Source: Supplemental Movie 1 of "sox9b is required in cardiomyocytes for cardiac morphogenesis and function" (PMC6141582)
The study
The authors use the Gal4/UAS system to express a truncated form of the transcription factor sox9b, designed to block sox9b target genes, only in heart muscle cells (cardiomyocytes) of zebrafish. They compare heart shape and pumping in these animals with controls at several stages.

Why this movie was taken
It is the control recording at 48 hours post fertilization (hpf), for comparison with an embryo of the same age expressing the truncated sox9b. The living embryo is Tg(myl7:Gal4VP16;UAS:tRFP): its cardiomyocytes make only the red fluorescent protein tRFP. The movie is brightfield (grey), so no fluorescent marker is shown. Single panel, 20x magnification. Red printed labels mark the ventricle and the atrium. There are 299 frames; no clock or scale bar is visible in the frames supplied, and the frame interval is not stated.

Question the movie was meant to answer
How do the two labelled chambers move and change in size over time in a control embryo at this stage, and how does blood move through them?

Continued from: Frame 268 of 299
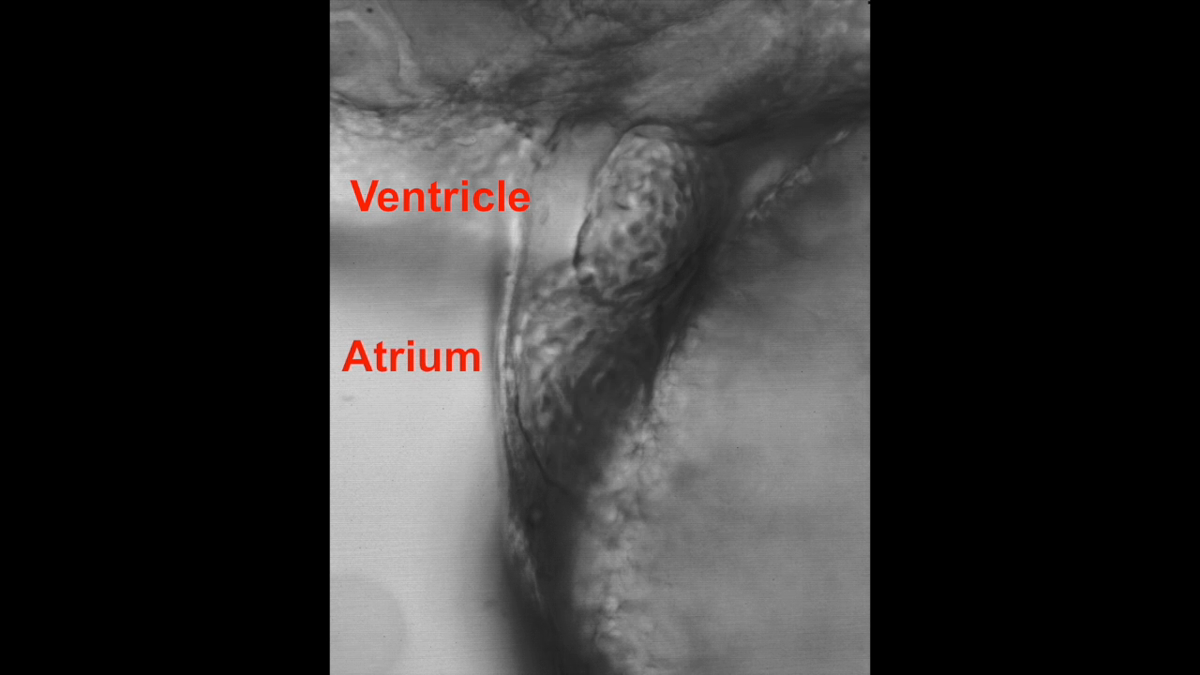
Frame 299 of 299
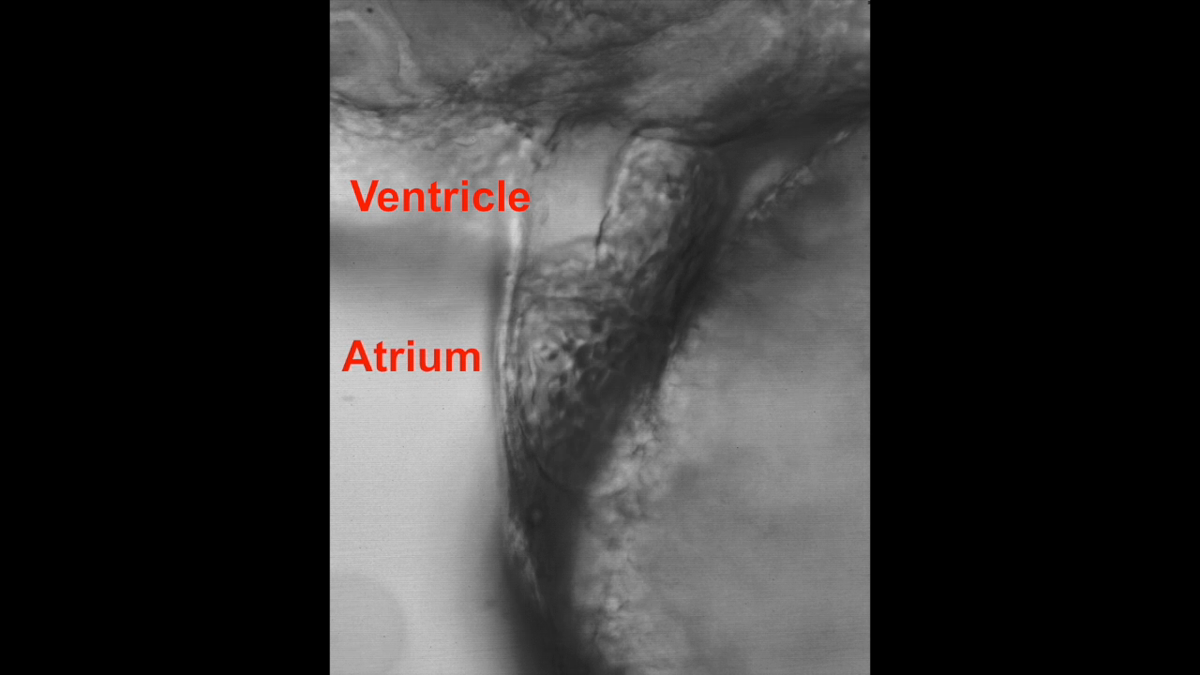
The ventricle ends the movie partway through another ejection. Its outline nearly matches the one 26 frames earlier, so rhythm and contraction strength show no visible drift to the last beat.

This cycle shows that the ventricle fills faster than it empties. It swells from a narrow column to a full oval in about six frames, as the atrium shrinks and its wall beads, but takes roughly ten or more to narrow again. Forceful atrial contraction probably explains the rapid filling, while ventricular muscle ejects more gradually against outflow resistance.

In the refilling atrium, smeared contents become distinct, rounded profiles during ejection, so inflow is probably already slowing. Their pattern differs from the same phase one beat earlier, again favouring blood cells. A fold still crosses the junction at mid-ejection, consistent with cushions or canal wall narrowing the opening, though it may be stretched atrial wall. The control baseline is therefore steady, alternating pumping; complete closure against backflow remains unproven.

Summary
The heart works as a two-chamber pump whose chambers fill and empty in alternation. From other work, venous pacemaker cells start each beat, conduction slows at the atrioventricular canal, and the ventricle contracts last. This movie fits that order. The ventricle is already ejecting as the movie opens; its cardiomyocytes shorten until about frame 11, narrowing the lumen and drawing the canal toward the outflow end while the atrium expands. The ventricle stays small until about frame 15. The venous end of the atrium stirs first (about frame 12), the atrium then contracts, its wall beading, and the ventricle swells to a full oval by about frames 21–22. It holds this shape for only two or three frames before ejecting again.

The movie contains 11 ventricular fillings, from about frame 21 to frame 289, on average 26.8 frames apart. Filling takes about 6 frames and emptying about 13. Their spacing and extent barely change, so pacemaking, conduction and contraction are steady, with no skipped beat. Cell-sized profiles form a new pattern at each beat while the walls repeat theirs, so most are circulating blood cells. No clock is visible, so beats per minute cannot be given.

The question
The movie answers the question partly. Chamber motion is clear: the atrium is broad when the ventricle is small (frames 8–14) and small when the ventricle is full (frame 21), and this cycle repeats throughout. These are changes in outline within one focal plane, not measured volumes.

Blood movement is partly resolved. Blood cells in the atrium move toward the canal through most of ventricular ejection, nearly stop once the ventricle is contracted, and drift forward again before it widens; where they can be followed, almost none reverses. Streaks continuous through the open canal during atrial contraction (near frames 44 and 232) support rapid filling, but cells there are too fast to follow. Passage into the outflow tract is inferred from ventricular narrowing. Other work finds reversing flow in the canal at 48 hpf (PMC2773122); none is seen here, but a local jet could be missed. One control embryo cannot by itself show any effect of truncated sox9b.

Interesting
1. The ventricle pulls the atrioventricular junction toward the outflow end at every ejection, and atrial blood follows at about the same speed. This could help the atrium draw in venous blood. The motion is certain, the suction a guess. Venous flow and pressure could be measured while ventricular contraction alone is weakened, for example in *vmhc*-deficient embryos, since *vmhc* is needed for ventricular contractility (PMC7912383).

2. The canal wall folds into a rim within a few frames of peak filling and stays folded into early ejection (frames 24–30, 81, 134, 266–268). Endocardial cushions may be closing the canal before mature leaflets exist. The timing is fairly secure, the seal unproven. Light-sheet imaging of labelled endocardium and red cells would show closure and any backflow.

3. In every beat, mid-atrial blood drifts toward the canal about four frames before the ventricle visibly widens (for example frames 11–14 and 251–256), at about the time the venous end of the atrium moves. Late venous inflow or the first atrial shortening could drive this; backflow from the canal would push the other way. Confidence is high for the direction, low for the cause. High-speed tracking of *gata1*-labelled red cells alongside cardiomyocyte calcium imaging could separate these explanations.

